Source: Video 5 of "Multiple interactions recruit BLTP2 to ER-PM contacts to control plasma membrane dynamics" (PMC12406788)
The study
BLTP2 is a large bridge-like lipid transfer protein anchored in the endoplasmic reticulum (ER) by an N-terminal transmembrane helix. The authors express tagged BLTP2 in several human and other mammalian cell lines and ask at which membranes it is found and what it binds there.

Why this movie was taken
It is part of the live imaging of macropinosomes, vacuoles formed by bulk uptake at the cell surface. A live COS-7 cell expresses BLTP2 with an internal EGFP tag (BLTP2^EGFP). Fluorescent antibody against MHC-I (anti-MHC-I-647), added to the medium, broadly labels the plasma membrane and macropinosomes. Three panels, left to right: merge (anti-MHC-I magenta, BLTP2^EGFP green), anti-MHC-I-647 alone in grey, BLTP2^EGFP alone in grey. Spinning-disk confocal, 7 s between images; the printed clock runs from 0.1 to 19.9 min. The file contains repeated frames. Scale bar 2 µm.

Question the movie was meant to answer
What happens over time to a macropinosome's shape and position, and does the BLTP2 signal near it change, and if so when and where?

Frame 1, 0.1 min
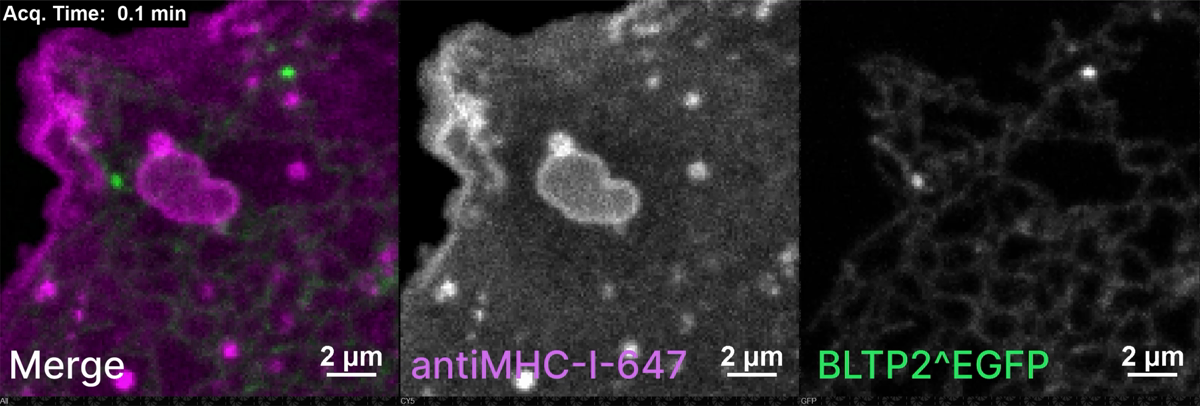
The cell has taken in part of its surface in bulk: the anti-MHC-I antibody marks both a ruffled cell margin and a macropinosome almost 5 µm long lying about 2 µm inside the folds, its wall derived from plasma membrane. Actin-driven ruffles that fold over and seal normally make such vacuoles, but the closure of this one is not seen. In other cells, closing macropinosomes lose the plasma-membrane lipid PI(4,5)P2 and then gain Rab proteins (PMC2726762); some instead fail to mature and fuse back with the surface (PMC8325962). BLTP2 is built to carry lipids along a hydrophobic groove from the ER to a closely apposed membrane, and in human cells overexpressed BLTP2 is found at ER–plasma membrane contacts (PMC12270902). The movie asks whether, and at what stage, this vacuole becomes such a partner.

For now it does not appear to be one. BLTP2 is spread thinly through the ER tubules, which leave a gap where the vacuole sits, and no BLTP2 rim follows its membrane. Two bright BLTP2 spots stand out, one between the vacuole and the cell edge; they could be ER contacts with the plasma membrane or with small vesicles, or protein aggregates. The vacuole is two-lobed, with a small MHC-I-rich body against it, which suggests recent or incomplete fusion, or a slack membrane; one frame cannot separate these. Its age is unknown.

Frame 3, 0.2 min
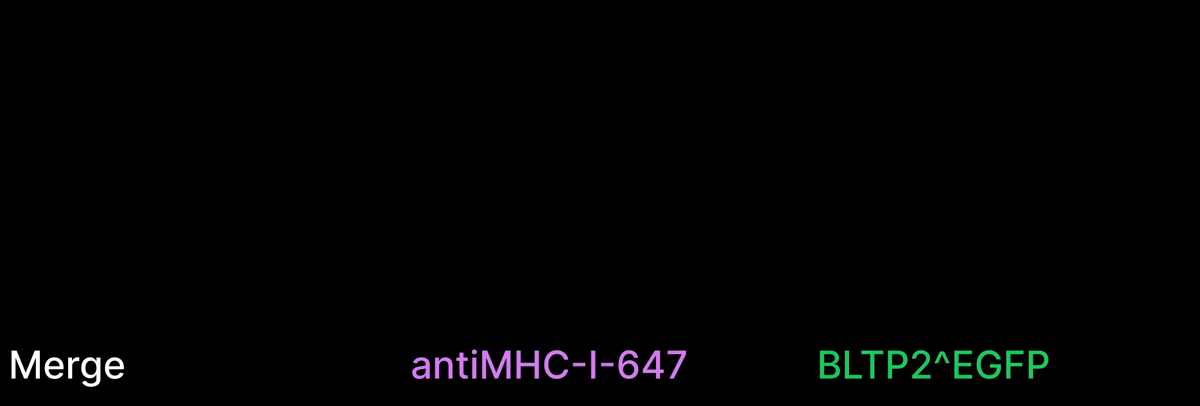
Nothing can be said about the cell at this moment: the frame holds no image, because both markers, the printed clock and the scale bar vanish together. That is a gap in the video file. Loss of BLTP2 or MHC-I, bleaching or a focus shift would not erase the clock.

The macropinosome was unchanged up to the gap, but the frame before it repeats the same 0.1 min image, so this is not evidence that the vacuole is stable. The last usable state therefore stands: a two-lobed vacuole with no BLTP2 rim, and BLTP2 spread thinly through the ER. Whether the lobes round up into one, and whether the ER closes in on the vacuole, must be judged from the next real image.

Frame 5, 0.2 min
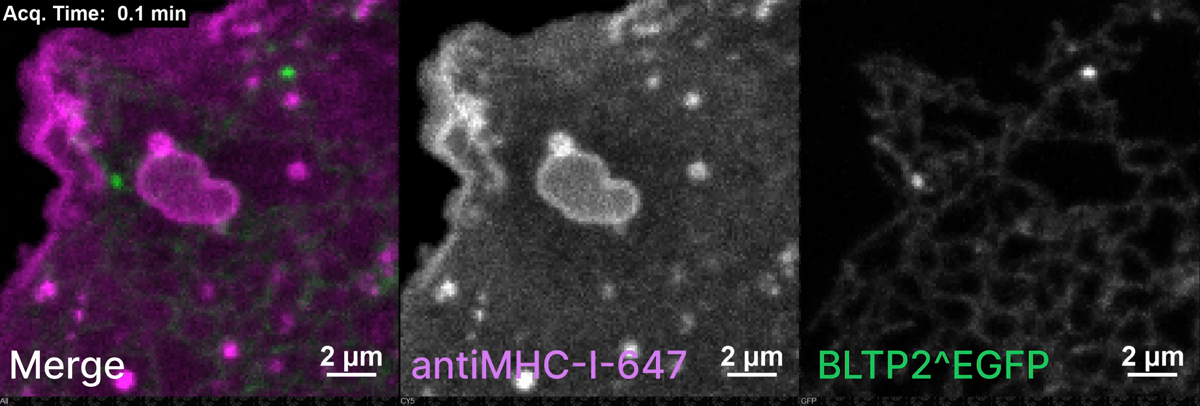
The cell has not moved on in time. The picture returns with its clock still at 0.1 min and the same two-lobed macropinosome, so this is the opening moment shown again, and it says nothing yet about whether the vacuole rounds up, moves or gains BLTP2.

The repeat does allow a closer look at BLTP2 near the cell edge. The bright spot between the vacuole and the margin is not isolated: it lies on a short, ER-like BLTP2 strand that runs along the inner MHC-I-labelled fold and partly overlaps it. That makes an ER contact with the plasma membrane somewhat more likely than a free aggregate, although the strand could simply pass above or below the fold within the optical section. Around the vacuole, ER tubules come near its border in places, but BLTP2 is no stronger there than in the rest of the network, so there is still no sign that the vacuole membrane recruits it.

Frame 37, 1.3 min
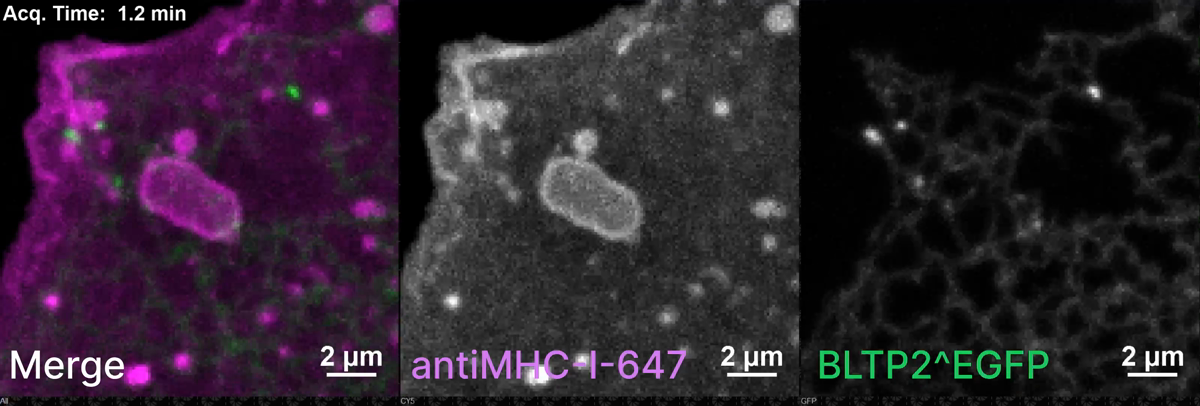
BLTP2 is now concentrating, first at the ruffling cell edge and, from about 1.0 min on the clock, at one small site on the macropinosome. From about 0.4 min, the faint BLTP2 strand at the base of the MHC-I-rich fold brightens into a short rod overlapping MHC-I. By 1.2 min it is a compact spot with a second beside it, while the original spot nearer the vacuole fades. This strengthens the case for ER contacts with folded plasma membrane or tubules derived from it, although ER shifting into the optical section could contribute. Meanwhile the margin bulges out and spreads, filling its notch, as expected from continuing actin-driven ruffling.

The macropinosome loses its sharp waist by about 0.9 min and becomes one smooth, elongated body with little change in size, probably as membrane tension evens out. Its small MHC-I-rich companion separates, returns, stretches and rounds up again beside it, so repeated docking is likely but fusion is not shown. The vacuole still lacks a BLTP2 rim, but at its inner tip one or two BLTP2 dots at 1.0–1.2 min are already brighter than any part of the nearby ER, probably the first contacts with its membrane.

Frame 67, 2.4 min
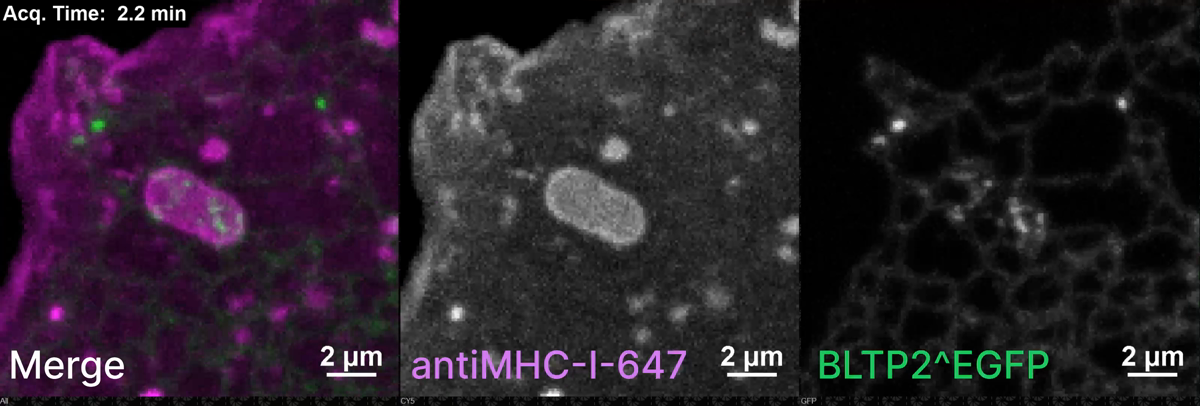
The macropinosome is gaining BLTP2, in discrete patches rather than an even coat. By 1.3–1.4 min on the clock, the first BLTP2 puncta at its inner tip are joined by others. By 1.7 min more appear at the end facing the cell margin, and by 2.2 min both clusters contain bright dots and short streaks, clearly stronger than the surrounding ER. BLTP2 over the vacuole has risen about twofold since 0.1 min while the ER network has not changed. Since BLTP2 is ER-anchored, ER tubules are probably forming contacts at both ends, after the vacuole membrane acquired something it binds. In another COS-7 cell of this study, BLTP2 arrived on a macropinosome just after PI(4,5)P2 returned to it, which the authors read as the vacuole fusing back with the plasma membrane. This vacuole may therefore already be open to the surface through a narrow, unseen connection, but no lipid probe or fluid marker tests that here. MHC-I now fills the vacuole profile more evenly, so the optical section may be grazing its surface; that would expose contacts there, but would not easily explain their gradual brightening.

The vacuole stays elongated and only slightly narrower. Its small MHC-I-rich companion moves clear without fusing. The margin pushes out a lobe that broadens, and BLTP2 persists at its base, briefly as a streak, so the vacuole does not simply replace that site.

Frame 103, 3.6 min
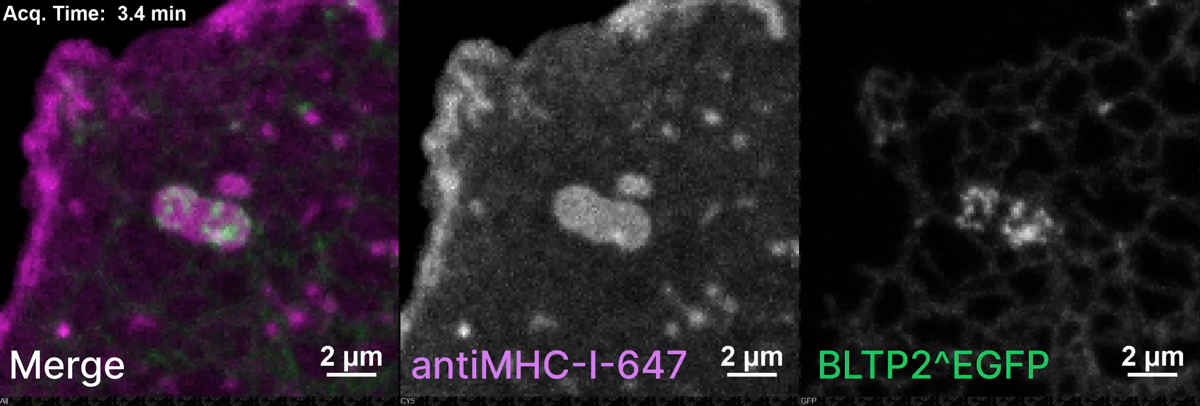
The macropinosome keeps gaining BLTP2, and the contacts are multiplying at its two ends rather than spreading evenly. Between 2.2 and 3.1 min on the clock the few dots at each end become more numerous and brighter, and by 3.4 min they form two dense, reticulated clusters with a BLTP2-poor band between them. BLTP2 over the vacuole rises by more than half again in just over a minute, while the ER does not brighten. That fits progressive recruitment better than a grazing optical section alone, probably as ER-anchored BLTP2 is captured by something newly available on the vacuole membrane.

A shallow waist returns at 3.4 min, in that band. Whether the ER contacts shape the membrane or simply favour the two lobes cannot be told. The vacuole shortens slightly, from nearly 5 to about 4.5 µm, and MHC-I over its whole profile grows brighter relative to its surroundings. It may be flattening, so that its upper and lower walls enter one optical section, as a slow loss of fluid would cause; a shift in depth would look similar. Its MHC-I-rich companion comes back against it at about 2.8 min and stays close without visibly fusing.

At the cell edge the lobe collapses and refolds, while the BLTP2 spot at its base fades, nearly gone by 3.4 min. That could mean contacts dissolving as the fold remodels, or the spot leaving the focal plane; transfer of BLTP2 to the vacuole is not shown.

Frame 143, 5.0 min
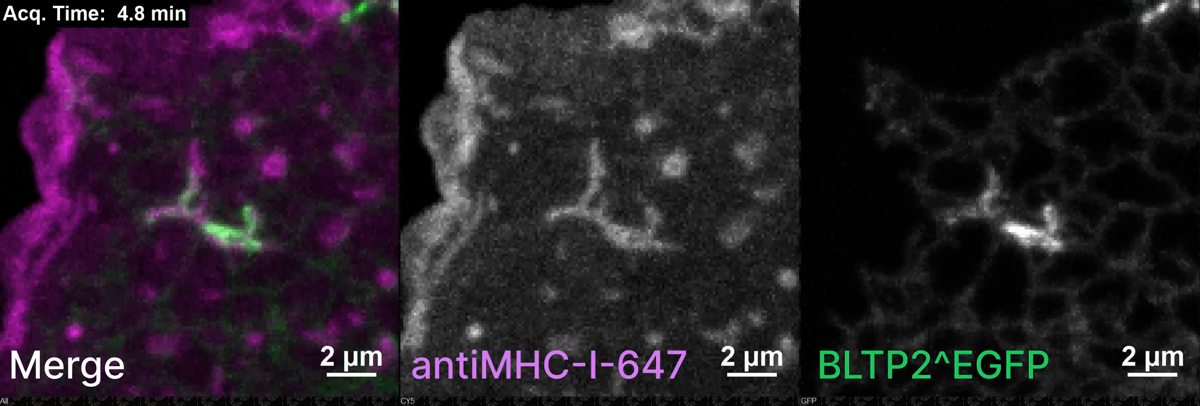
The macropinosome collapses and turns into tubules, with BLTP2 already on it beforehand. Up to 3.6 min on the clock it is still a plump body with BLTP2 patches. At 3.8 min it tapers toward the cell margin and puts out a small bud, and by 4.0 min, within about 15 s, most of its width is gone. Such speed means rapid fluid loss. The vacuole could empty outward through a pore to the surface, as the study's authors read similar collapses in other COS-7 cells, or lose water across its membrane; osmotic shrinkage does promote tubulation in other cells (PMC9203271). No pore is resolved here. The slack membrane is then drawn out, probably by curvature-forming proteins, motors or both. By 4.8 min MHC-I marks a branched tubule with one arm about 2 µm long, so the membrane is being reshaped rather than lost.

BLTP2 consolidates from patches into continuous streaks along this membrane, brightest on the thicker inner segment and weaker at the outer tips. ER contacts therefore probably persist and extend through the collapse; concentration by shrinking surface could add to the brightness. Whether BLTP2 drives tubulation, or lipid is moving, is not shown.

The MHC-I-rich companion stays separate.

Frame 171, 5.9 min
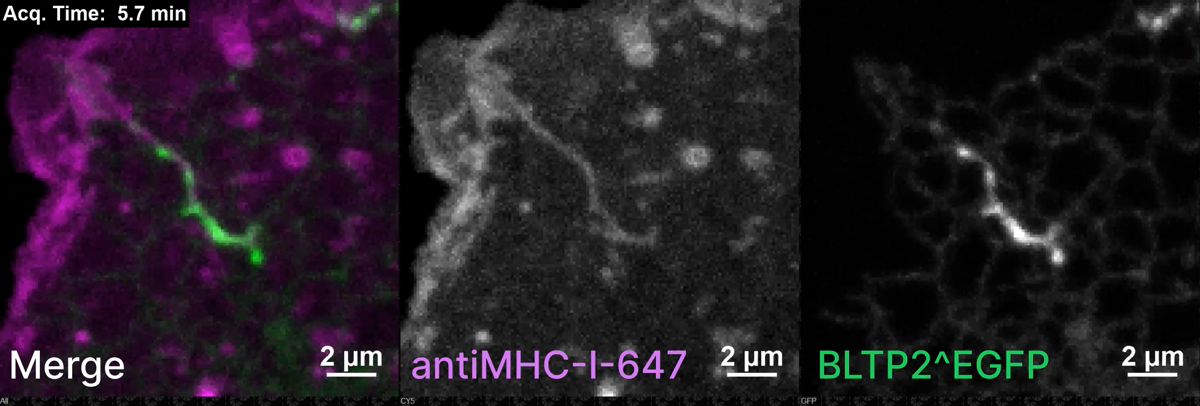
The macropinosome-derived membrane now reaches the cell edge, and BLTP2 follows along it only part of the way. At 5.0 min on the clock, the longest arm bends toward the margin. By 5.2 min, a thin MHC-I tubule spans the remaining few micrometres to the base of a ruffle, while the neighbouring arm shrinks to a stub. Meanwhile the inner end sends out a thin MHC-I tail toward the cell interior, which shortens again by 5.5 min, so membrane is briefly drawn out in both directions. That speed fits microtubule motors pulling the tubule, although a tubule from the plasma membrane could have met it, or part could have come into focus. The apparent continuity suggests membrane continuous with the surface, but fusion and a shared lumen are not shown.

BLTP2 lags behind the membrane. Strong signal covers about the inner 6 µm until 5.5 min and gains roughly 1 µm by 5.7 min, when a bright bead appears nearer the margin; the outermost few micrometres remain only weakly labelled. ER contacts therefore probably form on tubule already laid down, which argues against BLTP2 leading its extension. BLTP2 stays strongest on the inner segment, which briefly opens into a small loop at 5.5 min, then thins.

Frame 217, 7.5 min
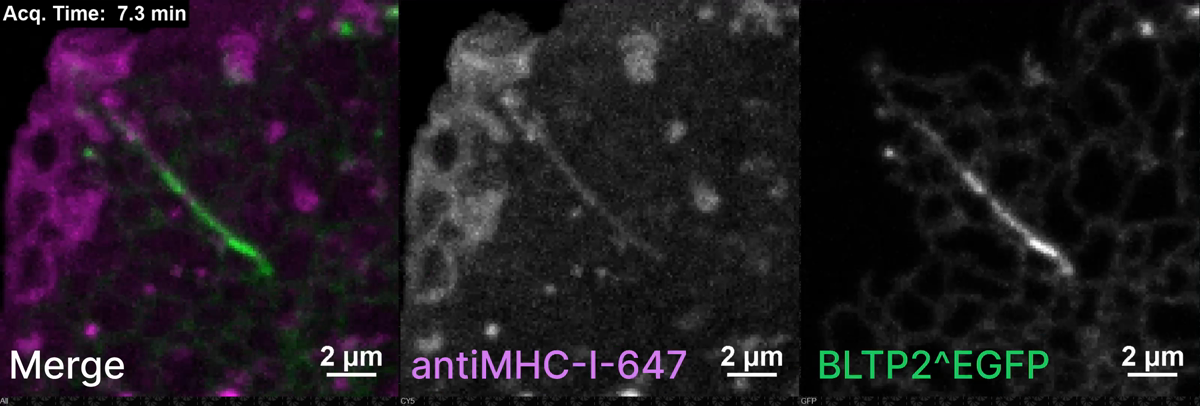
The macropinosome-derived tubule pulls straight and thins, while BLTP2 stays along most of its length. At 5.7 min on the clock it is sharply kinked. The kink relaxes through 6.5 min, its side stub disappears, and by 6.7 min the tubule is nearly straight. The inner tip stays almost in place, so the tubule was probably drawn taut between two anchors, or settled along a microtubule.

The two markers now run in opposite gradients: MHC-I is weakest toward the inner end and strongest near the margin, whereas BLTP2 is brightest at the inner end, and its beads nearer the margin merge into a weaker, more continuous streak. The antibody label is dimming across the whole cell, and that accounts for most of the tubule's loss of brightness here, but uniform bleaching cannot make a gradient. Less membrane per length at the inner end, or membrane that has drained toward the surface, would explain it. ER contacts thus appear to outlast the thinning. By 7.3 min the join with the margin is no longer clear, so continuity with the surface remains unproven.

At the margin, ruffles fold into rings around unlabelled spaces, possibly new macropinocytic cups. From 6.2 min a separate BLTP2 spot appears on a nearby inner fold and persists, suggesting another local contact.

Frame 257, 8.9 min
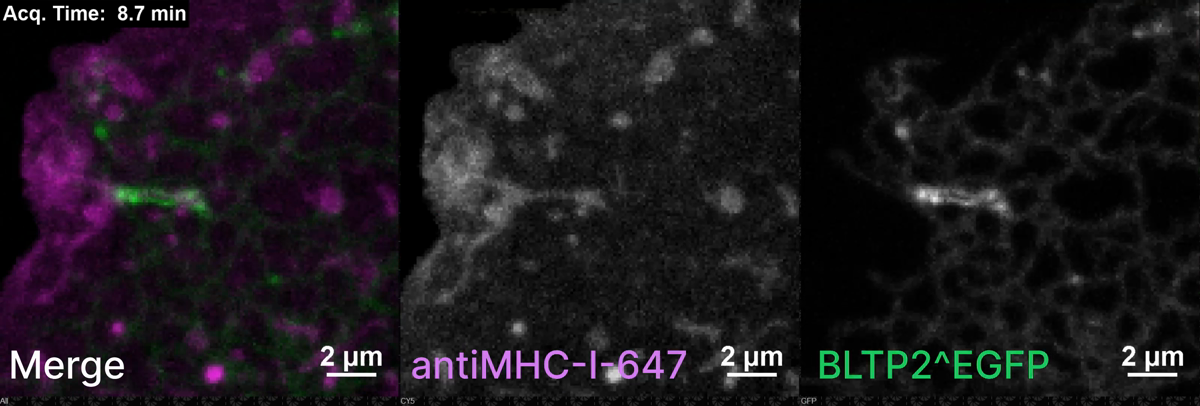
The macropinosome-derived tubule lets go at one or both ends and contracts, and BLTP2 goes with it. Until 7.7 min on the clock it stays straight and roughly 9 µm long. By 8.0–8.2 min its outer end is a small MHC-I knob separated from the ruffle it had approached, which weakens the case for a stable fusion there. Within about 15 s it then swings round, bends and shortens to roughly 4–5 µm, its inner tip moving toward the margin. This fits tension released as an anchor fails, perhaps with motor pulling.

By 8.5–8.7 min its outer end meets a different fold, where a BLTP2 spot had just sat. MHC-I looks continuous across the join, so this is a new candidate for return to the surface, though docking or overlap would look the same.

BLTP2 stays bright and resolves into two strands flanking MHC-I. The membrane has probably widened with ER on both sides, or doubled back. ER contacts evidently survive rapid movement, so they are firmly held.

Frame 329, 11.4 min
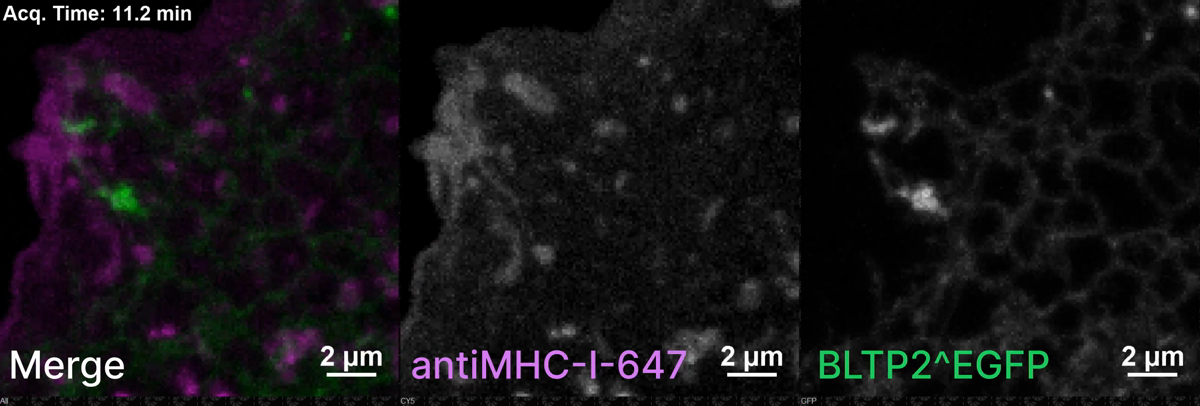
The macropinosome-derived tubule shortens to a compact remnant, while BLTP2 spreads onto membrane near the cell edge. By 9.1 min on the clock, a faint BLTP2 arc extends from the tubule around the margin-facing side of a rounded MHC-I-rich body. By 9.5 min the arc reaches a neighbouring fold, where BLTP2 then gathers into a short rod. MHC-I overlaps the arc in places, so ER contacts have probably extended along connected membrane, although a separate fold lying against the tubule would look similar.

The inner segment then contracts quickly, from roughly 3 µm at 9.3–9.5 min to a bright knot about half as long at 9.8 min, which later becomes irregular. Its total BLTP2 hardly changes during the contraction, so contacts already there are being packed together rather than newly made or lost. MHC-I on it falls from nearly twice its surroundings at 8.7 min to about equal by 10.9 min, a local loss that bleaching of the whole field would not give. Probably the membrane drained toward the surface; BLTP2 lagging behind on ER is also possible. Fusion is still not shown.

By 11.2 min the arc has faded to a thin, broken link, suggesting contacts thin out between the two foci as the margin spreads and refolds.

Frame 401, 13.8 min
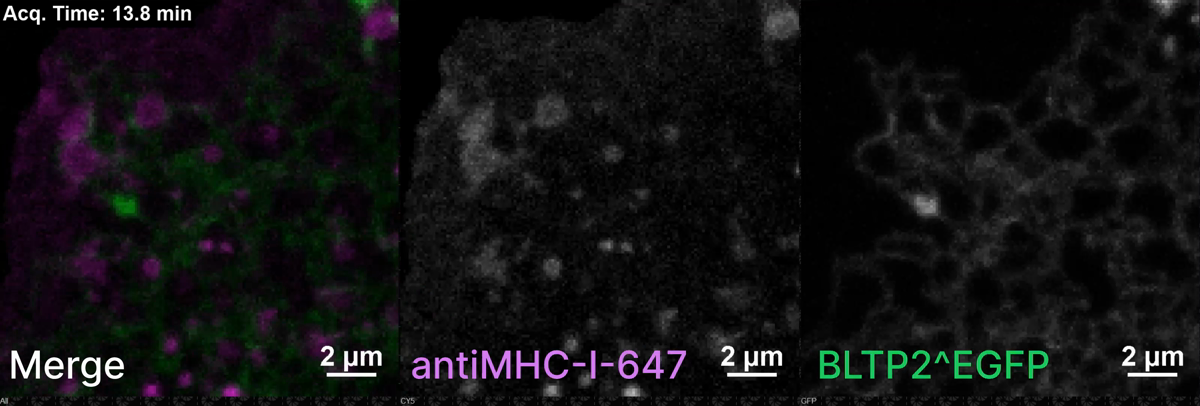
The macropinosome remnant now keeps only a shrinking BLTP2 focus, while contacts near the cell edge dissolve. The BLTP2 rod on the neighbouring fold becomes a spot by 11.6 min on the clock, dims, and is gone by 13.8 min. The ER network keeps its brightness and a thin ER loop curves around the MHC-I-rich folds there, so BLTP2 is probably losing its binding partner as ruffling calms and the margin flattens, rather than the ER withdrawing or the label bleaching.

The inner knot stretches into a rod at 12.9–13.3 min, then compacts to a smaller spot. It still changes shape like pliable membrane, which argues against an inert aggregate, yet MHC-I there remains barely detectable, so what BLTP2 binds is uncertain.

A second MHC-I vacuole nearby behaves differently. It is elongated at 11.3 min, with a tapered tail toward the margin, and a BLTP2 spot sits at that tail from about 11.7 to 12.6 min. As the tail draws in and the vacuole rounds up to about 1.4 µm across, the spot fades, leaving no BLTP2 coat. A contact can thus form and dissolve without collapse. Farther along the cell, a straight MHC-I tubule appears by 11.9 min, and a BLTP2 streak becomes clear beside it by 12.9 min, again suggesting that ER contacts follow the membrane, though focus could contribute.

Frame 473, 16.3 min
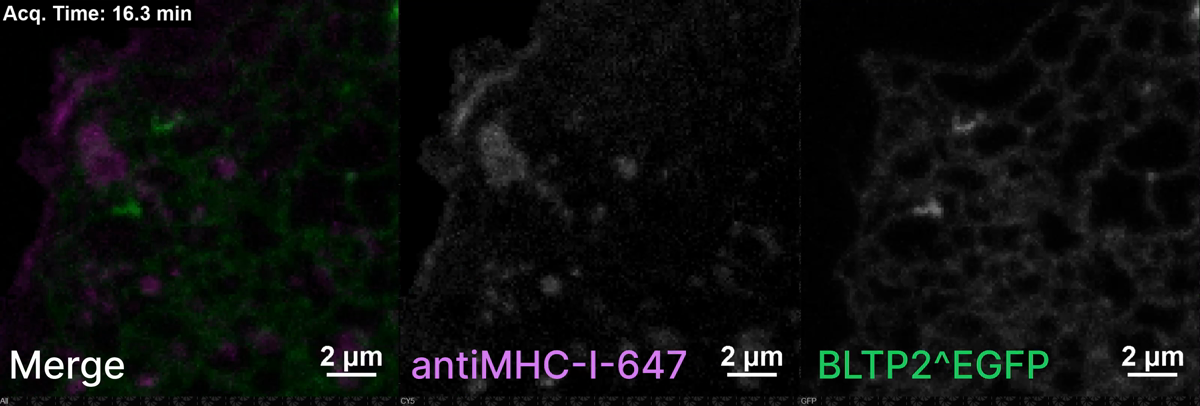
A second vacuole now seems to repeat the sequence on a smaller scale: BLTP2 gathers first, then the vacuole collapses. The round MHC-I vacuole, about 1.4 µm across, gains a BLTP2 spot on one side by 13.9–14.2 min on the clock. The spot persists while the vacuole keeps its size for well over a minute. From about 15.6 min the vacuole narrows, losing roughly half its profile by 16.1 min, and stretches out along the BLTP2, which lengthens from a partial arc into a streak. By 16.3 min the round MHC-I body is gone, leaving a short, bent BLTP2 streak with only a trace of MHC-I. MHC-I brightened as the body narrowed, as expected when the same membrane is packed into less space and unlike an object leaving focus, so rapid fluid loss into a thin tubule is the likelier explanation. Whether the fluid escaped through an opening to the surface cannot be seen.

The larger lobed MHC-I body nearer the margin still lacks a BLTP2 coat, so membranes may become competent at different ages. The original remnant stretches, compacts and spreads again, keeping a BLTP2 focus. The margin retracts and refolds without regaining a bright BLTP2 focus, so ruffling alone does not recruit it.

